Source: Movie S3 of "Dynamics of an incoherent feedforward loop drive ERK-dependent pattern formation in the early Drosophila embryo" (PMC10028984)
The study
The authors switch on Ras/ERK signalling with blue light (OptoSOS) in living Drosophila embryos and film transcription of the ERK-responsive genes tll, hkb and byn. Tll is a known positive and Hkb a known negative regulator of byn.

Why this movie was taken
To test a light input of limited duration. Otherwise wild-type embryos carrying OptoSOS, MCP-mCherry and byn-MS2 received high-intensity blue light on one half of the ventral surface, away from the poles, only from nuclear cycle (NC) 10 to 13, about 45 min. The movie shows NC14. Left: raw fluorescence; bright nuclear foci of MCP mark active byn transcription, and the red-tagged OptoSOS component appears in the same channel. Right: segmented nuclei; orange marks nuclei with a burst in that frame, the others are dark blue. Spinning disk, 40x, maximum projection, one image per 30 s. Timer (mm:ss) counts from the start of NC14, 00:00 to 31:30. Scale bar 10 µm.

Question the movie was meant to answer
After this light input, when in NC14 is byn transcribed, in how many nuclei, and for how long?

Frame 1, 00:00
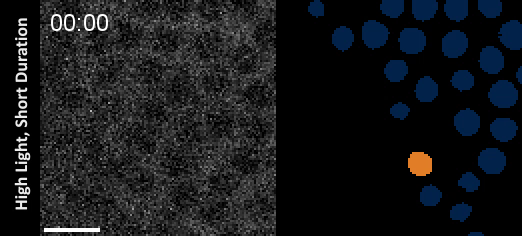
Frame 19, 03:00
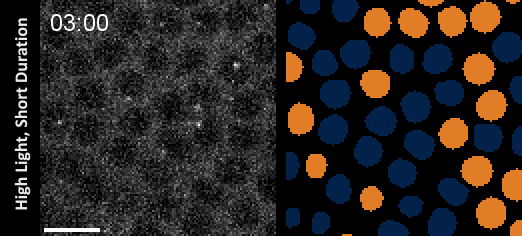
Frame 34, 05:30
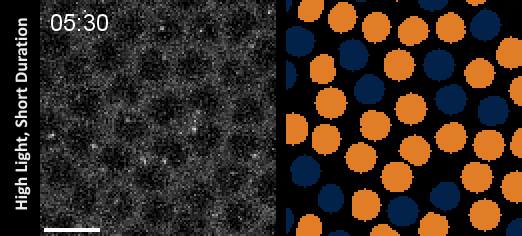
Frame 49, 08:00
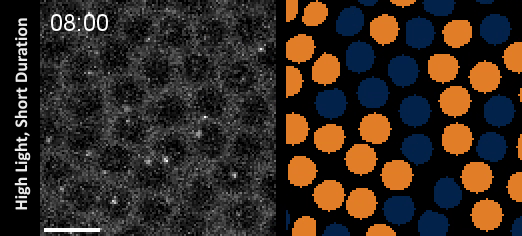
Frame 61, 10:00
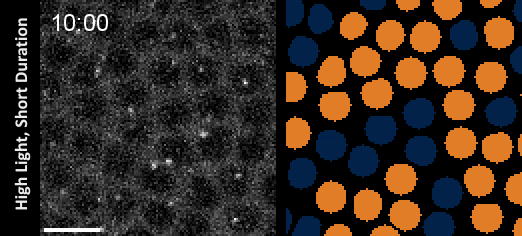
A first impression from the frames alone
One nucleus toggles byn calls in minutes-long blocks, reversibly, instead of flickering. In the displayed frames this nucleus is scored off to 02:30, on 03:00-05:00, off 05:30-09:30, on 10:00-14:00, off 15:00-21:30, on 22:30-26:30, and off 27:00-31:30. I see no exceptions inside the blocks, although some time points are not displayed. Other nuclei change call within 30-60 s, so simple smoothing of the calls or frame-by-frame noise does not easily explain this. Established: many genes show bursts nested within slower permissive and refractory promoter states. Inference: this byn locus may switch between two slow states while the shared activator (probably Tll) declines only gradually. A 6-7 min off block that reverses without new light argues against permanent Hkb repression here. It is one nucleus picked after inspection, so selection is a real concern, as are slow changes in focal depth.

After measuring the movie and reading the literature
One of two gene pauses is mis-scored
One fly-embryo nucleus seemed to switch a gene on and off in repeated minutes-long blocks, but in one of its two pauses the transcription spot is still bright and was simply not credited to it, leaving one real pause whose cause was not tested.

The deciding tests that cannot be run come first: there is no MS2-free embryo, no z-stack and no Hkb or Tll readout. The cause of any pause is therefore untested.

After the light pulse, most nuclei in this movie transcribe byn for much of the next half hour. The first reader saw one central nucleus coloured on and off in minutes-long blocks and proposed a slowly switching promoter. The colours are as described, with single exceptions at 1:00 and 25:30, and the nucleus was followed through 64 of 64 points.

The raw fluorescence removes one of its two pauses. A focus sits on the lower rim and is the brightest rim position in 9 of 9 points of the 'off' block 5:30-9:30, as in 5 of 5 before and 10 of 10 after. It is as strong as in the on blocks (56 against 48 and 58), and 0 of 49 comparable called-off windows reach that level. It fails a single-frame cut at 5:30. Foci were marked by hand and the nearest mask was coloured, so a rim focus can be missed or credited next door. The neighbour is coloured on throughout but shows its own separate peak in only 5 of 9 points; which error occurred is not known.

The second pause, 15:00-21:30, is dark (19; 5 of 11 null windows are as high). A weaker focus then appears at another position for 22:00-25:00 (0 of 83 null windows as high); the calls at 26:00-26:30 are not supported. This is one real interruption in one nucleus. Field-wide defocus is unlikely, but this focus could have left the projected slices.

Scoring error is not the general story. Of 12 scorable long gaps in this movie, 2 are bright and 10 dark.

Does byn switch slowly? My first argument against it, that long gaps are as frequent as one-rate switching predicts, fails its positive control (0 of 25). Better fits reject the plain chain in both embryos. In this movie a third state does no better than assuming two kinds of nuclei; in low light it gains 31-38 log units, at or above what mixed nuclei give in simulation (6-32). A slow state is thus undecided here and somewhat favoured there, on hand-marked calls that contain errors.

The paper bridges such gaps by definition, so its result is unaffected. Minutes-long inactive states are known at other fly promoters (PMC8302612), and reversible silence at eve (PMC11513125). What stands is a caution: mask colours should be checked against raw foci before being read as single-nucleus on/off times.

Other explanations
(1) Slow permissive/refractory byn states. Not excluded. For: 10 of 12 scorable long gaps are truly dark. A chain with an added slow off state beats the plain chain by 13.9 log units (26/40 nuclei) here and 80.4 (38/49) in low light; but a two-state model with missed foci beats the plain chain by more (39.3 and 91.7). Adding a third state to that gains -0.4 to 9.5 here, which two kinds of nuclei explain as well (difference -2.3 to 2.0). In low light it gains 31-38, at or above what mixed nuclei produce in simulation (5.9-31.7) though below the 3-state simulations' median of 46. So undecided here, somewhat favoured in low light. Calls contain block errors, and drifting inputs were not modelled. 35%.
(2) Lasting differences between nuclei plus missed foci. For: variance between nuclei 0.027 against 0.006-0.014 in the chain; 129 one-frame gaps against 75-111; fits as well as (1) in this movie. 50%.
(3) Hkb or falling Tll causes the 7 min pause. No readout in the movie; untested. Neighbours are mixed: four of six called on in 64-86% of the gap, track 22 only 50%. 5-10%.
(4) The focus left the projected slices. Not testable from a projection. The focus fades over 12:30-14:30 and returns elsewhere. 15%.
(5) Tracking swap: excluded. (6) Rim focus belongs to the neighbour: disfavoured, since two separate foci are seen in 5/9 points and the rim focus is nearer track 9.

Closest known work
Nearest, opened: PMC8302612. Live MS2 in Drosophila embryos; kr and sna+INR need two inactive states, the longer lasting minutes. Same: minutes-long silence at a locus that restarts. Differs: other promoters, polymerase-initiation analysis of many nuclei. Left as new: at most that one endogenous byn locus pauses for about 7 min, in 1 nucleus.
Opened: PMC11513125. eve 4+6 silence reverses within minutes when Knirps is exported (mean 2.5 min), memoryless; loci silent for under 2 min excluded because of bursting or missed detections. Same: reversible silence and the same caveat. Differs: repressor actively removed.
Opened: PMC10028984 (source). Same movie; bridges gaps by definition.
Abstract only: PMC7527239. Keenan et al. 2022 was not found in the searches.

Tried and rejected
Long-gap count against a one-rate chain: dropped as evidence, 0 of 25 detection in each positive control, 1 of 25 false alarms. First null-window run was contaminated by timer and scale-bar pixels (95th percentile up to 91) and put every on block at only the top 9-12%; repeated with those areas excluded. Even then 2 of 154 five-point windows reach the first on block's score. Predicting the calls by an in-mask threshold: best accuracy 0.81. Search for many-block nuclei: 1 found, 0.33 expected (0-2), not exceptional, with unproven power. Bright foci in or beside a mask called off: 34 of 339 (10%) here, so most masks agree; the low-light count (264 of 1229) is unreliable because of membrane OptoSOS. Not run: an MS2-free control (none exists), single z-slices (not supplied), Hkb or Tll levels (not imaged), refitting after correcting every call by raw signal.

